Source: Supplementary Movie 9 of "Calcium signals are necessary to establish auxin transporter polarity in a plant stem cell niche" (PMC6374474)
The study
The authors image the shoot apical meristem (SAM) of Arabidopsis inflorescences, disturb it mechanically or chemically, and examine cytoplasmic calcium, the auxin transporter PIN1 and microtubules.

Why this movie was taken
Pressing a glass pipette into the side of the SAM often injures cells, so the authors also tried stimuli meant to be non-injurious. Here a glass pipette that had been pressed against the meristem is withdrawn from contact. No inhibitor treatment is mentioned. The SAM expresses the calcium sensor R-GECO1 (magenta, brighter when cytoplasmic calcium rises) and, judging from the matching figure colours, the membrane marker 29-1 fused to GFP (gray, cell outlines). Single panel, confocal imaging in one optical plane, about one frame per second; the printed clock, read as min:s, runs from 00:00 to 03:01. The moment of withdrawal is not stated. A scale bar is drawn but its length is not given for this movie. No structures are labelled in the frames.

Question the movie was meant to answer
Does the calcium signal in the SAM change when a pipette is withdrawn, and if so, when and where?

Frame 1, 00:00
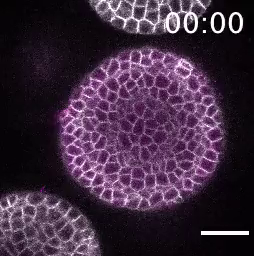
The Arabidopsis shoot apical meristem is a dome of small, thin-walled dividing cells that renews its stem cells and produces flowers from its flanks. This optical section cuts across the dome, with epidermis at the rim and deeper layers inside, and two neighbouring domes, probably young flower primordia, lie beside it. Turgor presses these cells against their walls, so pushing or releasing the surface changes wall and membrane tension. In other plant cells, such changes can open calcium-permeable channels; cytoplasmic calcium, normally kept very low by pumps, then rises briefly and may spread to neighbours. The experiment asks whether removing a load, rather than applying one, is also a stimulus.

At the start the meristem looks close to rest: R-GECO1 is low and fairly even across the dome, with no wave or broad patch of high calcium. The outlines marked by 29-1 are continuous almost everywhere. The exception is one small site on the flank, which bulges, is brighter in R-GECO1 and has blurred, irregular outlines. It is probably where the pipette touches, so pressing may already have strained or damaged cells there before any release; the pipette itself cannot be made out clearly. The primordia show weaker R-GECO1 than the meristem, perhaps from lower calcium, less sensor or a different depth, so the difference alone says little.

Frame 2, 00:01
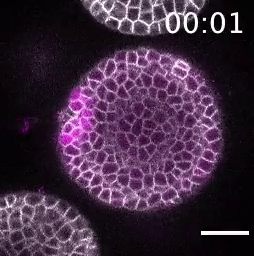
Cells on the flank have raised their cytoplasmic calcium within about a second, very probably because the pipette has just let go. R-GECO1 brightens strongly in a patch of roughly ten cells, in the epidermis on either side of the suspected contact site and in the layers just beneath it, while the rest of the dome stays at rest. A small curved bright edge now lies free of the tissue, straight out from the contact site. It is probably the rim of the pipette tip, because a similar curved edge marks the tip in the companion movie of a pipette pressed into a meristem. The dome and its neighbours shift toward that side, as expected if a pushed apex springs back.

Unloading probably changes membrane tension abruptly and opens calcium-permeable channels. One frame cannot separate direct activation of all these cells from very fast spread between them. The outermost cells at the contact point itself stay dim, with disordered 29-1 outlines. They may be damaged and have lost sensor, so a wound signal from them remains possible.

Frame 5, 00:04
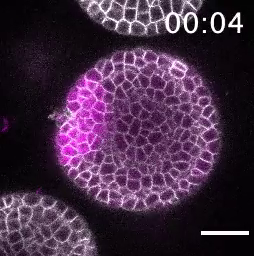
The calcium signal is now spreading from cell to cell. Over three seconds R-GECO1 brightens in successive neighbours, from roughly ten cells to about thirty. The front advances at about 0.7 cell per second, both along the epidermis to either side and inward to about the fourth layer. The first cells stay bright, so influx or release still matches or outpaces the pumps, while cells just ahead of the front remain at rest.

This ordered recruitment argues against all these cells responding directly to unloading, although the first patch may have. Heavily buffered calcium diffuses poorly, so some other carrier is likely: a relay in which each cell triggers the next, through plasmodesmata, the wall or transmitted tension, or a messenger spreading from the contact site. In wounded cotyledons, amino acids diffusing through the wall space have been proposed as such a messenger (PMC9586480). The movie cannot distinguish these.

At the contact site, ragged material marked by 29-1 now projects outward, while the curved edge, probably the pipette tip, has stopped at a distance. The projection suggests torn or extruded cell contents, which strengthens the case for injury contributing to a supposedly gentle stimulus.

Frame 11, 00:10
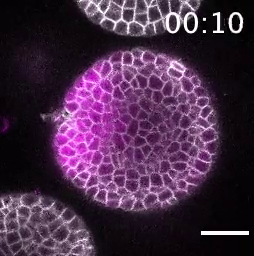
The calcium wave is still recruiting cells, but it is slowing and weakening as it moves away from the contact site. In six seconds R-GECO1 brightens in only about two more cells inward and one or two along the epidermis on each side, roughly a third of the earlier pace. The sharp front has become graded: the newest inner cells brighten gradually and only partly, and the far half of the dome stays at rest.

A relay that fully regenerated in every cell should keep its speed and strength. This decline fits better with a messenger that spreads from a source and is diluted, or a relay that loses gain, although signal from inner cells may also be dimmed by overlying tissue.

Most of the first cells hold their high signal rather than fading, so calcium entry and removal are roughly balanced in them. Only cells right at the torn edge have dimmed slightly, which could be early recovery or loss of sensor from damaged cells. The ragged 29-1-marked material projects a little further, consistent with continuing extrusion.

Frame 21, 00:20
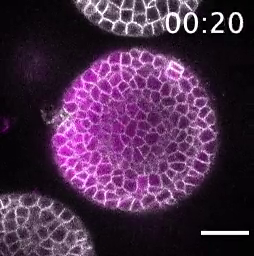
Calcium is now beginning to fall near the contact site while it is still rising toward the centre, so the steep front is flattening into a shallow gradient. R-GECO1 fades slightly in many of the first cells, though a few on the flank stay bright. The far side does not dim alongside them and has even begun a faint rise, so bleaching is an unlikely cause; pumps are probably beginning to outpace calcium entry.

Meanwhile three to four more cells away from the site brighten, each less than the one before. The pace, about 0.4 cell per second, is no slower than in the previous interval. Steady speed with falling strength fits neither simple picture well: a purely diffusing messenger should keep slowing, as local waves do in wounded cotyledons (PMC9586480), and a fully regenerating relay should keep its strength. A relay that loses gain is possible, as are two processes working together.

Two sites run ahead of the smooth gradient. A single inner cell brightens above its neighbours, and so does the inner cell of a pair strongly marked by 29-1 on the opposite flank, while cells around them are still near rest. They may be more sensitive to a weak signal, or may be firing independently. The pair looks recently divided, but the movie does not show whether that matters.

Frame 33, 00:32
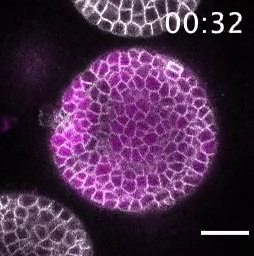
The calcium rise has become a pulse with a trailing zone of recovery. A crescent of cells a few layers in from the contact site loses R-GECO1 signal, clearly from about 00:24, and by 00:28 is dimmer than both the cells beside the contact site and those nearer the centre. These cells rose within the first ten seconds, so their pumps probably needed about twenty seconds to overtake calcium entry. Ahead of them the front crosses the centre and reaches the opposite flank without slowing. Centre cells rise to somewhat under twice their starting signal and the far flank to about one and a half times, so nearly the whole section has now responded. One far epidermal cell lights up more strongly by 00:28.

A messenger merely thinning out from its source should not leave a trough behind it; entry must also shut off within each cell, or the cells must desensitise. The patch around the torn material stays bright, perhaps because damaged or strained membranes keep leaking calcium.

The inner cell that fired ahead of the wave and the strongly 29-1-marked cell no longer stand out, mainly because their neighbours have caught up. They look more like early responders to the same signal than independent brief spikes.

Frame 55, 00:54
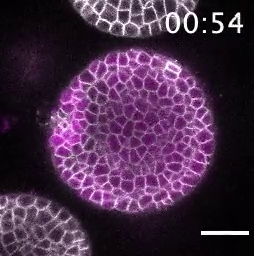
The calcium wave has finished crossing the meristem and the tissue is now mostly recovering, roughly along the path of the wave. The opposite flank is last: its R-GECO1 peaks between about 00:40 and 00:50 at half as much again as its starting signal, while centre cells, which peaked by about 00:32, are already falling. The flank epidermis farther round from the contact site fades too, so the across-dome gradient has nearly gone. Because the far side was still rising as nearer cells fell, bleaching cannot explain the decline. No new front appears, so the release seems to have triggered one pulse; pumps are probably clearing calcium from each cell in turn.

The trough a few layers in from the contact site is back near its starting level and does not fire again. The cells around the torn 29-1-marked material are the exception. Their bright patch dims and shrinks slightly but persists nearly a minute after the release, with a sharp boundary against recovered neighbours. Continued high calcium so close to disrupted cells favours local damage or sustained leakage. That the trough cells do not re-fire beside it suggests they are refractory, or that the persistent calcium is not itself the spreading signal.

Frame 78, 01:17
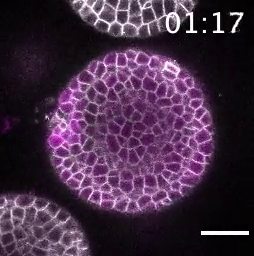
Calcium recovery continues slowly, and the elevated cells next to the contact site are now joining it. R-GECO1 fades gradually in that patch, until one epidermal cell bordering the torn material stands out, with a few moderately bright neighbours. Since most of the patch recovers, its cells probably kept working pumps and faced prolonged but declining calcium entry, as leaky membranes reseal or a local wound signal runs down. The cell that stays bright may be more seriously injured.

The centre dims to near its starting level and the trough cells stay low, so no second wave starts. The opposite flank dims as well but is still about a third above its starting level, so it is simply the last region to recover; bleaching is not needed to explain the decline. One epidermal cell beside the strongly 29-1-marked pair brightens modestly around 01:02 to 01:06, then fades without recruiting neighbours, probably an isolated spike.

Faint 29-1-marked debris lies farther outside the contact site, consistent with contents still drifting from damaged cells, while the surrounding tissue keeps its shape.

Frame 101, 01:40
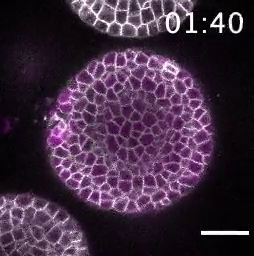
The meristem keeps recovering, and high calcium is now nearly confined to the epidermis bordering the contact site. The subepidermal cells just inside the torn material, still bright at 01:17, lose R-GECO1 signal until they approach the trough cells behind them. The remaining bright cells lie on either side of the gap: the brightest one and its immediate neighbour on one side, and a moderately bright pair on the other. The inner cells have probably regained control of calcium as the spreading stimulus ran down, whereas the gap's neighbours, more likely to have strained or leaky membranes, still take some in.

Elsewhere the opposite flank and the centre return to about their starting level, while cells nearer the contact site sink to roughly 15 to 20% below theirs. Their 29-1 signal stays level, so a simple loss of focus is unlikely. Pumps may be holding calcium below its earlier level, although sensor bleaching or leakage confined to the cells that responded most could look the same.

No new front starts in the meristem. In the flower primordium on the contact side, one epidermal cell has become slightly brighter than its neighbours. The 29-1-marked outlines remain disrupted at the gap, with no visible sign of repair.

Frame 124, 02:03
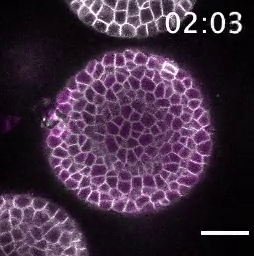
The last strongly elevated cells are now recovering, so the meristem has nearly completed its response to the probable release. The brightest epidermal cell beside the gap loses R-GECO1 signal steadily, falling by more than a third between 01:40 and 02:03, most of it before about 01:52. Its outline stays rounded and continuous, so it has probably resealed its membrane or reduced calcium entry enough for its pumps to catch up, although slow sensor leakage could also dim it. This weakens my earlier suggestion that its persistent signal marked a more serious injury.

The smaller cell between it and the gap dims more slowly and is now the brighter of the two. Together with a small spot at the torn edge and the moderately bright pair across the gap, it still points to local strain or damage. The 29-1-marked material there stays ragged and granular, with no visible repair.

Across the rest of the dome R-GECO1 drifts only slightly lower, least on the opposite flank, and no new wave starts as the last bright cell recovers. The strongly 29-1-marked pair stays quiet. In the flower primordium on the contact side, the single slightly bright epidermal cell persists.

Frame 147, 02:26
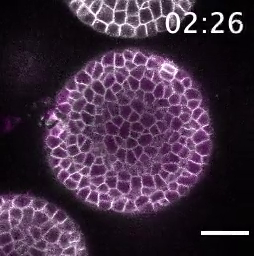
The meristem has nearly settled, and the epidermis bordering the gap shows its only clear change. On one side, both cells of the moderately bright pair lose a little R-GECO1 signal but remain above their recovered neighbours, the one farther from the gap slightly brighter. On the other side, the cell that was brightest earlier dims further toward its neighbours, and the smaller cell next to the gap fades more slowly. Their outlines stay intact, so calcium removal probably now exceeds whatever entry remains.

The small spot at the torn edge stays bright. It overlaps disorganised 29-1-marked membrane, so it could be a dying cell or trapped sensor rather than a living cell holding calcium high. The ragged material shows no visible closure. With no second wave more than two minutes after the probable release, a lasting wound edge alone does not seem enough to restart the spreading signal.

The flower primordium on the contact side, however, begins to change. From about 02:05 its R-GECO1 rises slowly where it leaves the field, while its edge facing the meristem hardly changes and the other primordium stays level. This is probably a calcium rise of its own, starting outside the view.

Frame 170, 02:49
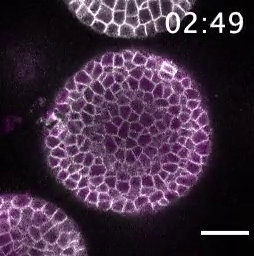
The meristem stays close to settled, while the calcium rise in the flower primordium on the contact-site side gathers pace. R-GECO1 there climbs slowly until about 02:40 and then faster to 02:49. It is strongest where the primordium leaves the field and in an epidermal cell nearby, and weakest toward the meristem. The other primordium and the facing meristem cells do not brighten, so a general gain change is unlikely.

The gradient suggests a signal arriving from outside the view. It may be spontaneous: in the same authors' recording of an unpressed shoot apex, calcium rises appear and spread through meristem and primordia over minutes. A delayed effect of the release, for example through the shared stem, cannot be excluded. The rise also shows that this primordium carries usable sensor, so its earlier dimness was at least partly low calcium.

The strongly 29-1-marked pair shows no clear change. Beside the gap, epidermal cells dim further, while the torn edge stays ragged and starts no second wave in the meristem.

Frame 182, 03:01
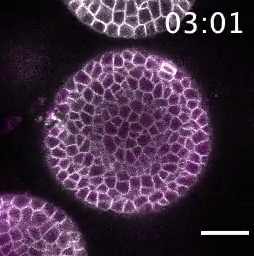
The flower primordium's calcium keeps rising to the end of the movie, while the meristem stays settled. R-GECO1 climbs by about another quarter where the primordium leaves the field, and cells toward its middle brighten modestly by 03:01, while its edge facing the meristem changes least. This is consistent with slow, weakening spread from outside the view, but its trigger remains unknown. The meristem cells across the gap do not respond, so nothing visible passes between the two organs in this time.

The strongly 29-1-marked pair stays quiet, and the torn edge remains ragged and unrepaired. Cells near the contact site end about a third below their starting R-GECO1 signal, those at the centre moderately below, and the opposite flank back at its starting level.

Over three minutes, the probable release was followed within about a second by one calcium wave. It crossed the whole visible dome in about half a minute, weakening with distance, and then cleared, slowest beside the contact site. Because cells there look damaged, this movie cannot separate unloading from injury as the trigger.

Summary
The shoot meristem is a dome of turgid cells that keep cytoplasmic calcium low by pumping it out, so a brief entry or release can act as a signal. At 00:00 R-GECO1 is low and fairly even. By 00:01, very probably just after the pipette lets go, about ten flank cells around the suspected contact site raise calcium. The rise spreads to about thirty cells by 00:04 at 0.7 cell per second, then continues at 0.3 to 0.4 cell per second. It crosses the centre and reaches the opposite flank by about 00:30, weakening with distance from more than twice to about one and a half times the starting signal. From about 00:20 the first cells recover; by 00:28 a trough lies behind the front, suggesting that entry shuts off or cells desensitise while pumps catch up. The opposite flank peaks at about 00:40 to 00:50. Cells beside the torn 29-1-marked material stay high longest, most fading by 02:03. No second wave crosses the meristem. A neighbouring flower primordium raises calcium slowly from about 02:05 and faster from 02:40 to 03:01.

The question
Mostly answered. Calcium in the meristem does change: R-GECO1 rises in a flank patch between 00:00 and 00:01, spreads across the whole visible dome in about half a minute, and has largely cleared by 02:03. It starts beside the suspected contact site and weakens with distance. The link to withdrawal is well supported though not labelled: a curved bright edge, probably the pipette tip, leaves the contact site between 00:00 and 00:01 and parks at a distance by 00:03, while the organs spring toward that side. Torn membrane and lasting calcium at the contact site mean injury could be the trigger instead. The companion movie of a pipette pressed into a meristem shows a similar wave, trough and lasting bright patch, so the pattern does not tell release from damage. There is no unreleased control, and one plane hides spread above and below.

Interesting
First, the early responders recover past their starting point. At 00:54 the trough is only back near its 00:00 level, but by 02:26 cells near the contact site are about 30% below it, the centre less so and the opposite flank not at all, with 29-1 steady. Overactive pumps could drive calcium below rest, perhaps leaving cells refractory. I am confident of the graded drop but not its cause: sensor bleached or lost in proportion to activity would look similar. A ratiometric sensor and a second release at varied delays would test it.

Second, the wave slows after the first few seconds but then keeps a steady pace while its strength falls. A purely diffusing messenger should keep slowing, and a fully regenerating relay should keep its strength, so a relay losing gain, or two processes together, may be at work. Tracking the front in three dimensions, with and without blocked plasmodesmata, would test this.

Third, the primordium's rise is strongest away from the meristem. It could be spontaneous, since the authors' recording of an unpressed apex shows such rises in primordia, or a delayed signal from outside the view. The organs also keep shifting toward the contact side, ever more slowly, to 03:01, consistent with slow stem recoil, though movement of the sample holder is possible; calcium recovers meanwhile, so cells may sense rapid unloading more than slow relaxation. This is tentative; withdrawing at different speeds, with wider imaging and a dye reporting membrane rupture, would test it.

